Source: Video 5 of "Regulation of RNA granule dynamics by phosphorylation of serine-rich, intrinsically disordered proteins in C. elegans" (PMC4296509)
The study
The authors study P granules, the membraneless RNA-protein granules of the C. elegans germline, in early embryos. They use genetics, biochemistry and live imaging to test which proteins control how the granules assemble and disassemble. MEG-3 is a serine-rich protein predicted to be largely disordered; PGL-3 is an RNA-binding core component of P granules.

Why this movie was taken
To compare the two proteins inside granules of a living embryo, avoiding fixation artifacts. It shows the posterior cytoplasm of a zygote (anterior left, posterior right) by lattice light sheet microscopy in dithered mode. Left panel: GFP::MEG-3, grey. Middle: mCherry::PGL-3, grey. Right: merge, MEG-3 green and PGL-3 red, with overlap yellow; a white oval marks two granules to follow. Each image is a maximum projection of 11 planes 0.3 µm apart, one stack every 580 ms. The printed clock runs 00:00 to 01:35 (min:s); the caption instead gives 34 s in total. No scale bar.

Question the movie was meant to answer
How are the two proteins distributed relative to each other in and around granules, and how do the granules behave over time?

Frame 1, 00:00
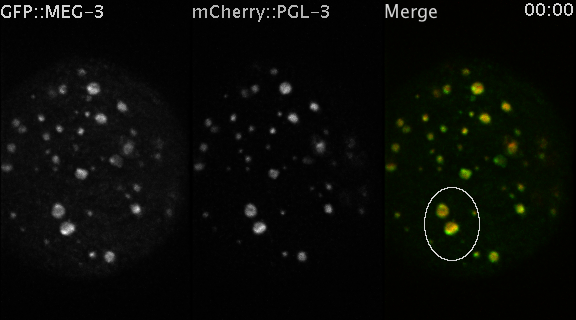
The posterior cytoplasm of this one-cell embryo is packed with assembled P granules, RNA-protein condensates without membranes that will be inherited by the germline lineage. From other work, granules dissolve in the anterior, where MEX-5 is high, and condense in the posterior, so the zygote concentrates them on the side that becomes the germline blastomere [PMC5262379]. PGL-3 forms much of the RNA-binding core and behaves like a liquid; MEG-3, largely disordered, is a candidate regulator of assembly. The movie asks whether the two mix evenly inside living granules, and whether that arrangement persists as granules move and meet.

Here nearly every granule contains both proteins, from faint specks to large rounded bodies, but the proportions vary: one granule toward the posterior is rich in MEG-3 and poor in PGL-3. Within large granules MEG-3 is uneven, and in the lower granule of the marked pair it is concentrated along one edge, while PGL-3 is brightest toward the centre. That suggests separate subdomains, but a small offset between the channels, shared by all the large granules, points toward the same edge, so part of this one-sided rim may not be real. MEG-3 also gives a faint haze through the cytoplasm, probably a dispersed pool, while PGL-3 shows little outside granules. The marked granules lie close together but remain separate, at least in this projection.

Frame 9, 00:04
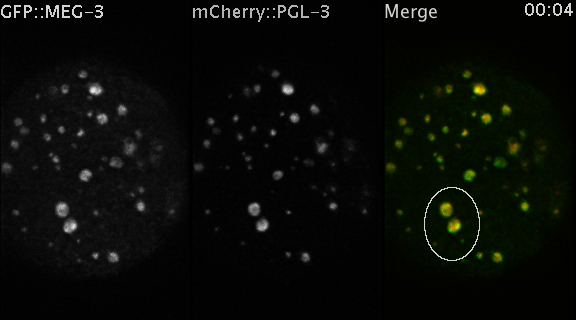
The granules keep their two-protein organization as the cytoplasm carries them along. Most shift slightly toward the posterior, by less than a large granule's diameter. They do not all move by the same amount or in quite the same direction, which suggests gentle cytoplasmic flow plus local jostling rather than only a shift of the whole embryo.

MEG-3 stays uneven in the large granules. In the mid-field granule it repeatedly outlines a more PGL-3-rich centre, and in the lower marked granule its bright patches shift from one side of the edge to another within seconds. All large granules share a small channel offset, about a twentieth of their diameter toward the marked pair's side, so a faint rim on that face alone means little. But MEG-3 also spreads about a tenth farther from the granule centre than PGL-3, and a fixed offset cannot move patches around the edge. MEG-3 probably reaches beyond PGL-3 at the periphery in patches that rearrange, or that turn with the granule.

The marked pair draws slightly closer but does not fuse, and no large granule visibly dissolves or forms.

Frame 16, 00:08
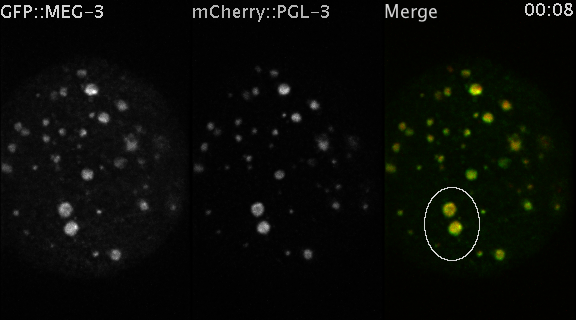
The two largest followed granules behave as separate bodies that can sit side by side without coalescing. Early in this interval the marked pair moves slightly apart, reversing the small approach noted earlier, then holds that spacing as both drift posteriorly. Proximity alone is therefore not enough for fusion here. They may never have touched, since the projection hides differences in depth.

The cytoplasm carries granules in different directions: the marked pair, the mid-field granule and several posterior ones move posteriorly, while the large granule near one side of the embryo slips anteriorly. In zygotes generally, anterior-directed cortical flow is balanced by posterior-directed flow deeper inside [PMC4966953], which could produce such a pattern, but local stirring could too.

MEG-3 patches keep shifting, but PGL-3 is not always brightest at the centre: in the upper marked granule its middle is now slightly dim, so the arrangement is not a simple PGL-3 core inside a MEG-3 coat. The MEG-3-rich, PGL-3-poor granule keeps its unequal balance while both its signals begin to fade, more likely from a shift in depth than from exchange of proteins. No large granule clearly assembles or dissolves.

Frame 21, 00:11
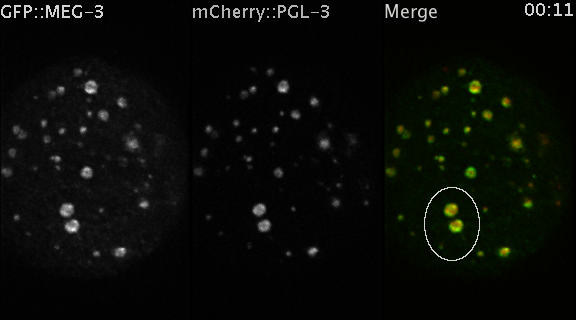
The marked granules come nearly edge to edge but still do not merge. Over about two seconds the lower one is carried toward its partner, which makes only a small posterior shift. The gap then stops closing in the last frames, and two rounded PGL-3 bodies remain distinct. Neighbouring granules share much of the lower granule's sideways drift, so uneven cytoplasmic flow probably brings the pair together without any attraction. They may also still lie at different depths.

MEG-3 still forms patches around PGL-3-rich interiors. In the large granule near one side of the embryo, a MEG-3-bright band along one face gives way to a patchier outline within seconds, fitting either rearrangement or rotation of the granule.

The MEG-3-rich, PGL-3-poor posterior granule fades almost completely. The imaged slab is only about 3 µm deep, so it probably drifted out of it; dissolution is possible, but no other large granule is clearly shrinking. Its distinct composition therefore can no longer be followed.

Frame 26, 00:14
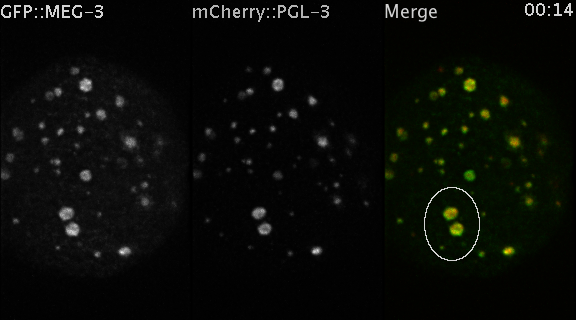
The marked granules now travel as neighbours, shifting together toward one side of the embryo at a nearly constant, almost edge-to-edge spacing. They remain two bodies, so close passage has still not led to fusion, though a gap in depth could keep them apart. Around them the flow has turned: most granules now drift anteriorly, fastest toward the opposite side, while a few, including one beyond the pair, still move posteriorly.

The mid-field granule changes its apparent composition only briefly. Its PGL-3 signal falls by almost half in about two seconds while MEG-3 dips much less, leaving it MEG-3-dominated; both then start to recover in the last images. Loss and return this fast argue against PGL-3 leaving the granule. A granule near the posterior edge instead loses mainly MEG-3. Opposite changes in neighbours argue against general bleaching, and a slight depth offset between channels could produce both as granules move in and out of the imaged slab. The earlier MEG-3-rich granule may therefore not have been truly PGL-3-poor.

MEG-3 remains patchy in the marked granules, where both signals stay strong, so their pattern is the safer evidence for subdomains.

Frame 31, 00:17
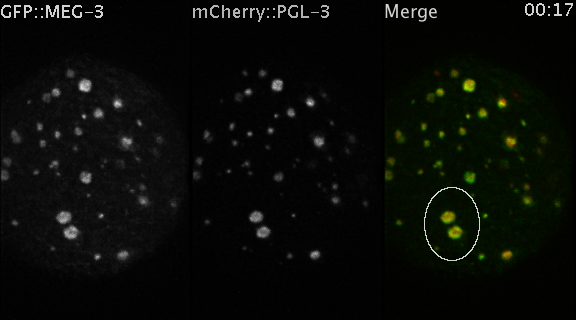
The marked granules still travel as partners without fusing, carried farther toward one side of the embryo with a slight anterior component at almost unchanged spacing. Each keeps its own rounded outline and patchy MEG-3. Staying this close for several more seconds without coalescing fits either a gap in depth or surfaces that resist merging; the projection cannot distinguish them.

The anterior drift that began in the last interval now includes three quarters of the granules followed, among them some posterior ones that previously moved the other way. Transport here is thus variable stirring rather than steady posterior delivery.

The mid-field granule regains most of the PGL-3 it had lost, and MEG-3 rises with it, though MEG-3 still dominates. Recovery within a second or two supports movement in depth over loss of PGL-3. At the posterior edge, a granule that looked MEG-3-poor shows MEG-3 again while a smaller one nearby loses some, which likewise favours shifts in depth over real exchange. A small MEG-3-rich speck brightens beyond the pair, either entering the slab or growing. No large granule clearly assembles or dissolves.

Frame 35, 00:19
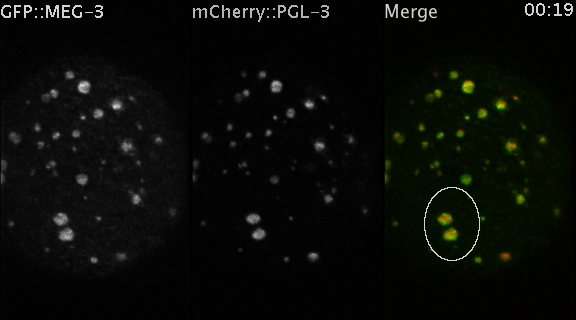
Cytoplasmic flow is now shearing the granule field. The marked pair, the mid-field granule and a posterior granule beyond them are carried anteriorly, while the large granules toward the opposite side barely advance and mostly slip sideways. The marked granules keep nearly the same spacing as their pairing axis turns slightly. They still do not fuse, so shared transport alone can keep them together. The anterior-moving posterior granule also closes on a small MEG-3-rich speck, though the projection cannot show whether they touch.

MEG-3 still sits unevenly around PGL-3: one granule carries it mainly along one face, and another has ragged MEG-3 patches reaching past a compact PGL-3 core.

Near the posterior edge, a faint granule brightens in both proteins, as expected if it enters the slab, although growth is possible. Another posterior granule loses MEG-3 while its PGL-3 holds, whereas the mid-field granule stays MEG-3-dominated, so whole-granule proportions remain hard to interpret.

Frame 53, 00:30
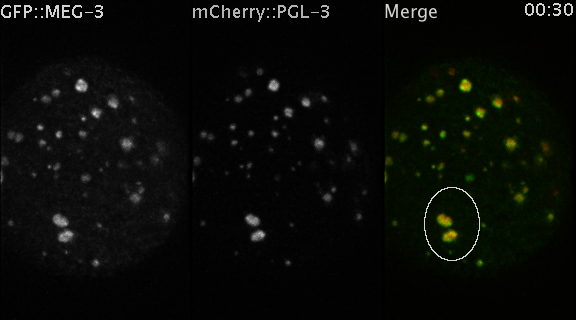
The marked granules hold their nearly edge-to-edge spacing for another 11 seconds without coalescing. Their pairing axis tilts, then returns, with almost no net displacement. Both granules look oval and change outline, with MEG-3 still uneven around PGL-3. Flow could bend or turn them, or they may not be simple spheres; these images cannot show how fluid the interior is.

Stirring continues, but net transport is small: several small granules anterior to mid-field drift posteriorly while large ones toward the opposite side slip slightly anteriorly.

Elsewhere the slab exchanges granules with deeper or shallower cytoplasm. The PGL-3-rich granule near the marked pair's side disappears within about two seconds, whereas the mid-field granule slowly loses its remaining PGL-3 and then much of its MEG-3. A granule near the posterior edge instead brightens in both. Losing the proteins in opposite orders fits exits through opposite faces of the slab with a channel depth offset, better than coordinated disassembly, though local dissolution of the mid-field granule is not excluded.

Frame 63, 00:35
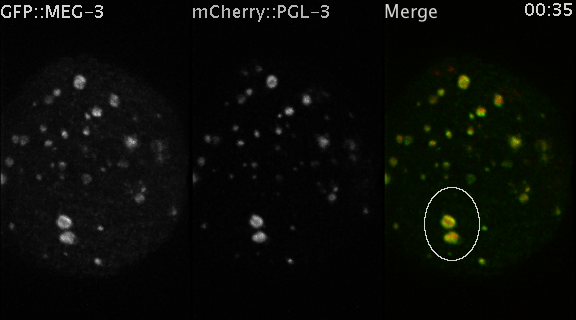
Posterior-directed flow dominates this interval, but it is uneven. Many mid-embryo granules move posteriorly by roughly their own width, whereas the large granules toward the side opposite the marked pair hardly follow, and the outermost instead shifts sideways toward the nearby cortex by about half its diameter. This shear brings a small, increasingly MEG-3-rich speck closer to a slower large granule, with no visible merger. Like the marked pair, it shows that flow can create encounters without attraction.

The marked granules also drift posteriorly, and the upper one goes farther, so their pairing axis turns while their separation barely changes. They remain two bodies. The upper granule goes from an elongated to a rounder profile, fitting either relaxation of a deformable body or rotation of an oval one.

MEG-3 now forms a clearer rim around a dimmer centre in that granule and in the large outermost one. PGL-3 dims at the same centres, more weakly in the upper granule but nearly as much in the outermost, so the dim interiors are partly shared rather than a MEG-3 coat over a full PGL-3 core. The mid-field granule persists as a faint MEG-3-rich outline with weak PGL-3, so its earlier fading has not led to complete disappearance.

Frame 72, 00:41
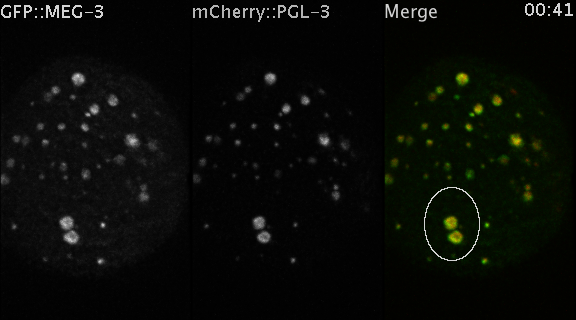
Cytoplasmic shear now splits the field between the marked granules' side and the opposite side: the marked pair and its small neighbours drift posteriorly, while large granules opposite and many small ones between them move anteriorly. The marked granules travel only about a sixth to a third of a diameter, the lower one farther, so their axis tilts back a little at nearly constant, almost edge-to-edge spacing, and again they do not fuse. The lower one becomes rounder, as its partner did earlier, fitting either relaxation of a deformable body or rotation of an oval one. MEG-3 remains patchy in both.

The mid-field granule brightens only briefly: within about two seconds MEG-3 roughly doubles and PGL-3 rises with it, then both fall again by 00:41. So quick a rise and fall in both proteins fits bobbing at the face of the imaged slab, not recruitment or disassembly. Posterior to it, a dim granule brightens in both proteins near where the MEG-3-rich granule faded at 00:11, and may be that granule returning. A granule near the posterior edge fades, losing MEG-3 before PGL-3, probably by leaving the slab.

MEG-3-rich specks beside the marked pair and beside a large granule opposite dim and rebrighten. The latter remains distinct from its large neighbour, so this close encounter still produces no visible merger.

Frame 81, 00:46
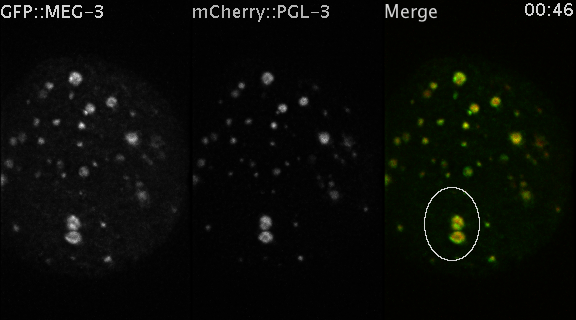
The cytoplasm keeps shearing: large granules opposite the marked pair mostly slip anteriorly, as do many small granules between, while the pair and its small neighbours drift posteriorly. The upper marked granule moves posteriorly by about half its diameter and its partner far less, so the pair turns until it lies across the embryo's long axis, mostly in the last second or two. The upper granule is the one nearer the anterior-moving field, so simple shear from that field would turn the pair the other way; a local eddy is more likely. Its spacing barely changes and it still does not fuse. In the final image the upper granule looks narrower and the lower one flattened. Deformation against each other is possible, but rotation or movement during the stack could do the same.

The mid-field granule, after a further dip, regains a compact outline and some PGL-3 along with its MEG-3. Recovery of both supports return toward the slab over disassembly, although reassembly is not excluded. Two granules posterior to it fade, probably by leaving.

MEG-3 now separates most clearly from PGL-3 in the upper marked granule, where it forms two bright bands with a dimmer middle that PGL-3 fills. The MEG-3-rich speck travels beside its large neighbour without visibly merging.

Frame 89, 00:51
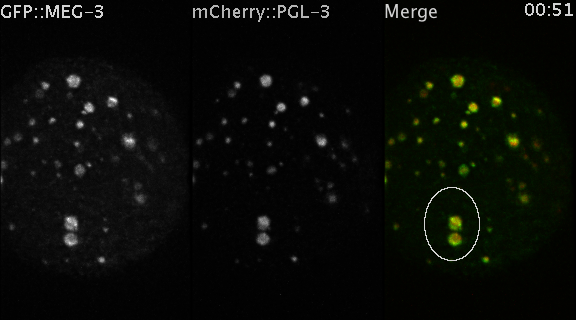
The marked granules separate slightly instead of fusing, even after their closest approach. Over a few seconds a thin dark gap opens between them, and both regain rounder profiles: the upper one was narrow and the lower one flattened. Rounding as they part is what deformable bodies released from contact or local flow stress would do, but rotation, or movement during the stack, remains possible. Their axis stays across the embryo. A tiny granule carrying both proteins settles against the upper granule beside the gap for about three seconds, without visibly merging.

The cytoplasm now carries most granules anteriorly, including the pair, which reverses its earlier posterior drift. Small granules move farther than the pair, while the large ones on the opposite side advance little. A MEG-3-rich speck beside the pair instead creeps posteriorly and dims, so flow stays locally uneven.

MEG-3 still forms shifting patches in the marked granules: in the lower one it favours the outer edge, then outlines more of the body. The mid-field granule brightens further in both proteins while staying MEG-3-dominated, which again argues against progressive dissolution.

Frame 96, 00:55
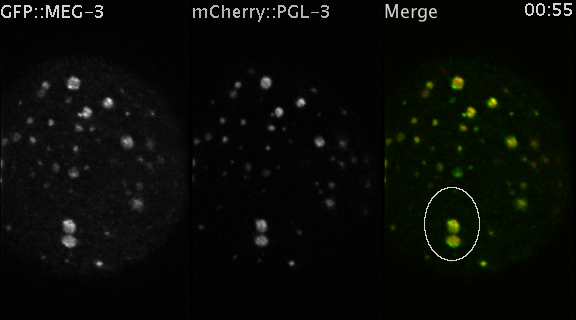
Most of the granule field drifts toward the marked pair's side with a continuing anterior component, but not as a rigid body. The mid-field granule travels farther anteriorly than the pair, the outermost large granule on the opposite side hardly moves, and the speck beside the pair still creeps posteriorly. The upper marked granule goes slightly farther than its partner, so the gap that had opened narrows again. This looks like flow varying the spacing, not lasting repulsion or progress toward fusion.

Next to a large opposite-side granule, the MEG-3-rich speck brightens in MEG-3 with little matching PGL-3. It appears to abut its neighbour yet stays distinct. It may be a small MEG-3 assembly docked on the surface, as MEG-3 condensates are known to do on PGL ones [PMC8238508], though a separate particle at another depth would look the same.

The mid-field granule loses most of its PGL-3 again and dims in MEG-3, while a small granule nearby keeps PGL-3 better than MEG-3. These opposite losses again favour shifts in depth over coordinated disassembly. MEG-3 stays patchy in the marked granules.

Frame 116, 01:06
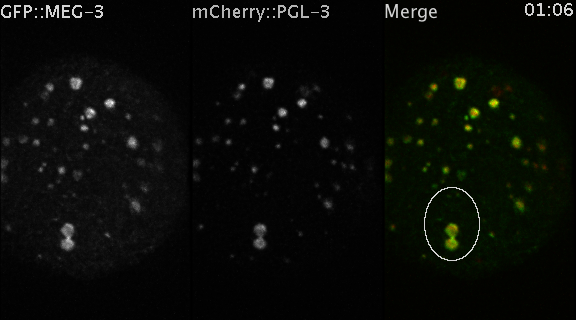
The marked granules make their first convincing connection. They close to their nearest spacing so far by about 01:03, and MEG-3 begins to fill the gap; by 01:06 a narrow bridge carrying both MEG-3 and PGL-3 spans it, giving them an hourglass outline. Blur alone is a poor explanation, since at the same spacing two seconds earlier the gap was clearly darker. This is probably contact, and perhaps the start of liquid-like coalescence, a change from the repeated passes without merging. MEG-3 leading PGL-3 would fit peripheral MEG-3 touching first, though its wider spread would also blur across sooner. The centres have drawn only slightly closer and two lobes remain, so completed fusion is not shown.

The cytoplasm reverses again. After about 00:59 many mid-embryo granules move posteriorly, while the large outermost one follows less. The pair instead edges toward its own side of the embryo, so shear persists.

The MEG-3-rich speck stays beside its large neighbour yet distinct, with little PGL-3. The mid-field granule dims further in MEG-3 as a small granule near it brightens in both proteins, and the bright granule posterior to the pair disappears gradually. Exchange through the slab remains the simplest explanation, though local dissolution or growth is possible.

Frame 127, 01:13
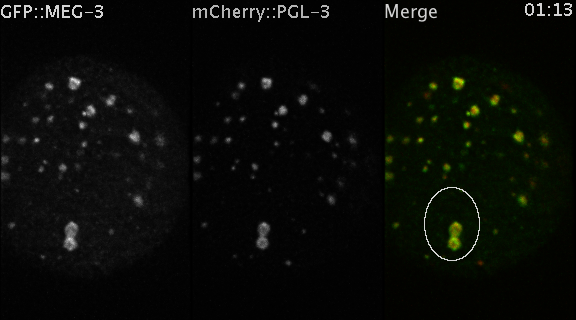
The marked granules stay joined, which makes the bridge seen at 01:06 more likely to be real contact than a momentary overlap. It persists for seven seconds in both MEG-3 and PGL-3. At first it stays under half as wide as the granules, then over the last few seconds it broadens in both proteins, MEG-3 to nearly two thirds of that width and PGL-3 to about half. A widening neck is what coalescence predicts, yet the centres do not draw closer and two lobes remain. Fusion is probably under way but slow, after a pause: viscous interiors or a stiffer MEG-3-rich periphery could resist it, although overlap in depth is still possible. In the lower lobe both proteins outline a dimmer interior.

Cytoplasmic shear continues without pulling them apart: posterior granules move toward the opposite side of the embryo while the pair holds its lateral position and drifts slightly posteriorly.

The mid-field granule fades out over about three seconds, probably leaving the slab, though its final dissolution cannot be excluded. A large opposite-side granule dims, particularly in MEG-3, leaving an uneven outline. The MEG-3-rich speck now abuts its large neighbour more closely but remains distinct, consistent with docking.

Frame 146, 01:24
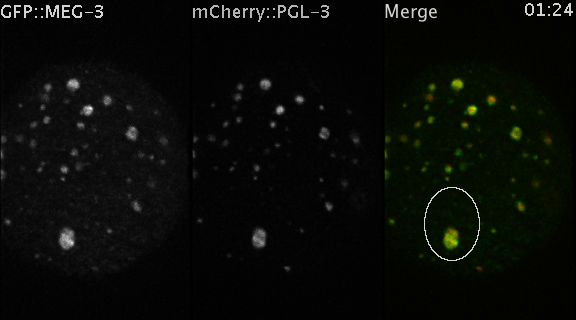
The marked granules now appear to coalesce, turning the slow contact of the last note into probable fusion. The neck almost fills within about five seconds, by roughly 01:18, and is gone by 01:21 in both MEG-3 and PGL-3; the joined body then changes more slowly, ending shorter, broader and oval. Surface tension acting on a deformable, liquid-like body would do this. One granule sliding over the other in depth could also shorten the profile, but widening and loss of the waist fit fusion better.

The proteins do not mix evenly as the outline smooths. From about 01:16 a MEG-3-bright band crosses the body. It lies just on the lower granule's side of the neck, where that granule's facing edge was already MEG-3-rich, then spreads toward the middle and breaks up by 01:24. Probably it is MEG-3 from that surface, overtaken by the merger and slow to disperse. PGL-3 is uneven too, in a different pattern.

The MEG-3-rich speck beside the large opposite-side granule is briefly hidden around 01:20, then shows only as a faint bump, so it may be partly behind its neighbour, merging with it or leaving the slab. Faint MEG-3-dominated bodies appear mid-field, probably entering the slab, perhaps including the mid-field granule that faded earlier.

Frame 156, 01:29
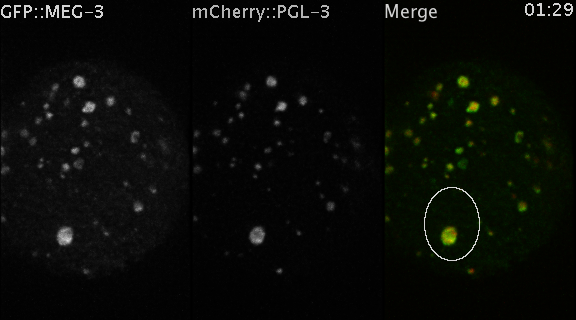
The coalesced marked granule is rounding up, which strengthens the reading of fusion. It shortens gradually from an oval to a nearly circular profile, its length falling to about 1.2 times its width, with no waist returning, as surface tension would do to a viscous liquid-like body. Rounding takes roughly 15 seconds from the bridged stage at 01:13, slower than the closing of the waist. Part of the shortening could still be rotation of an oval body in depth.

MEG-3 and PGL-3 remain unevenly mixed inside: the crossing band is less distinct, but each protein still favours its own patches. The outline therefore relaxes faster than the proteins blend.

The MEG-3-rich speck is distinguishable again as a bump on its large opposite-side neighbour, and the bump now shows in PGL-3 as well. Docking or a partial merger would both fit. Opposite-side granules drift posteriorly while the fused body moves slightly anteriorly. A posterior granule dims and opens a dark centre in both proteins, MEG-3 curving around it and PGL-3 split into two caps. It may contain a real hollow; the dimming itself is probably exit from the slab. The mid-field granule brightens again as a MEG-3-dominated disc, so if it is the same body it had not dissolved when it faded at 01:13.

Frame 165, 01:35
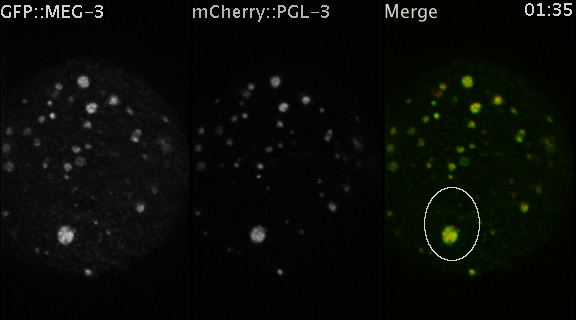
The fused granule now holds its shape, nearly circular and with no returning waist, so its rounding is essentially complete. Its diameter is about 1.3 times that of each parent, close to the 1.26 expected when two equal spheres pool their volume. Two granules stacked in depth would instead look no larger than one, so coalescence is now the strong reading. Both proteins stay patchy, in patterns that change within seconds and do not match, so they still do not blend evenly although the outline has relaxed. In the last images a tiny granule carrying both proteins sits against the fused body; it may be docking or passing.

Cytoplasmic shear persists: most opposite-side and mid-embryo granules drift posteriorly, while the fused body moves little. The bump on the large opposite-side granule smooths into its outline, by late merging or by turning out of view; its earlier disappearance and return argue for caution.

The posterior granule with the dark centre closes to a two-lobed body as both proteins brighten, while a PGL-3-rich one beyond the fused body regains MEG-3. Both fit shifts in depth better than protein exchange. No large granule clearly dissolves.

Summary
P granules in the posterior zygote are membraneless condensates that hold MEG-3 and PGL-3 together while uneven cytoplasmic flow carries them about. Flow repeatedly changed direction and sheared the field, bringing the marked granules almost edge to edge by 00:11–00:14. They then travelled as separate neighbours, came very close at 00:46 and drew slightly apart around 00:51, so proximity alone did not produce fusion. MEG-3 began to fill the gap from about 01:03, and a bridge containing both proteins spanned it by 01:06. The neck stayed narrow at first, widened by 01:13, almost filled by 01:18 and was gone by 01:21; the body was nearly circular by 01:35. Its diameter grew about 1.3-fold, close to the 1.26 expected if two equal spheres pooled their volume, as in coalescence of a liquid-like body. Both proteins stayed patchy throughout, including after fusion. Other granules faded and brightened within seconds, mostly fitting movement through the thin imaged slab; no large granule clearly assembled or dissolved. The printed clock is probably right: 165 stacks at 580 ms last about 95 s, not the caption's 34 s.

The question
The movie answers this partly. MEG-3 and PGL-3 share most granules but do not overlap perfectly. MEG-3 spreads about a tenth farther from the granule centre than PGL-3, sometimes forms rims or bands where PGL-3 fills the middle (00:11, 00:46), and adds a faint cytoplasmic haze. But PGL-3 is nearly as patchy as MEG-3 and can also have a dim centre; the two patterns match only weakly in the marked granules before fusion and not at all in the fused body. A small channel offset, common to all large granules, explains some one-sided rims but not the wider spread. This supports overlapping, incompletely mixed domains with MEG-3 somewhat more peripheral; projection and depth offset prevent a firm claim of a shell. Later work places MEG-3 in low-mobility clusters on the surface of liquid PGL condensates [PMC11266749, PMC8238508]. Granule behaviour is clearer: granules move with flow, often pass closely without merging, and one pair very probably fuses and rounds (01:06–01:35). The movie does not show what controls assembly or disassembly. In the study's movie of the anterior P1 cytoplasm, MEG-3 granules with little or no PGL-3 persist for tens of seconds, unlike the reversible flickers here.

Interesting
First, the marked pair lingered side by side before fusing, and its bridge stayed narrow for several seconds. A MEG-3-rich periphery might resist coalescence; other work proposes that MEG-3 clusters lower the surface tension of P granules [PMC11266749], which would slow rounding. I have low confidence, because a depth gap could explain the delay. Faster volumetric imaging of many encounters, with and without MEG-3 and its relative MEG-4, would test it.

Second, the proteins remained unmixed after the outline rounded. A MEG-3-bright band appeared at about 01:16 on the lower granule's side of the neck, where its facing surface had been, and broke up by 01:24. Surface MEG-3 may be engulfed during fusion and disperse slowly. I am moderately confident of the patchiness, less of the cause. Photobleaching part of a granule in each channel, and simultaneous two-colour imaging, would test it.

Third, a MEG-3-rich speck accompanied a large granule from about 00:35, later abutted it, and by 01:29 was a bump that also carried PGL-3 before smoothing away. Small MEG-3 assemblies might dock on granules, and some may merge. Confidence is low, since it may lie at another depth. Three-dimensional tracking with photoconvertible MEG-3 could show contact and transfer.

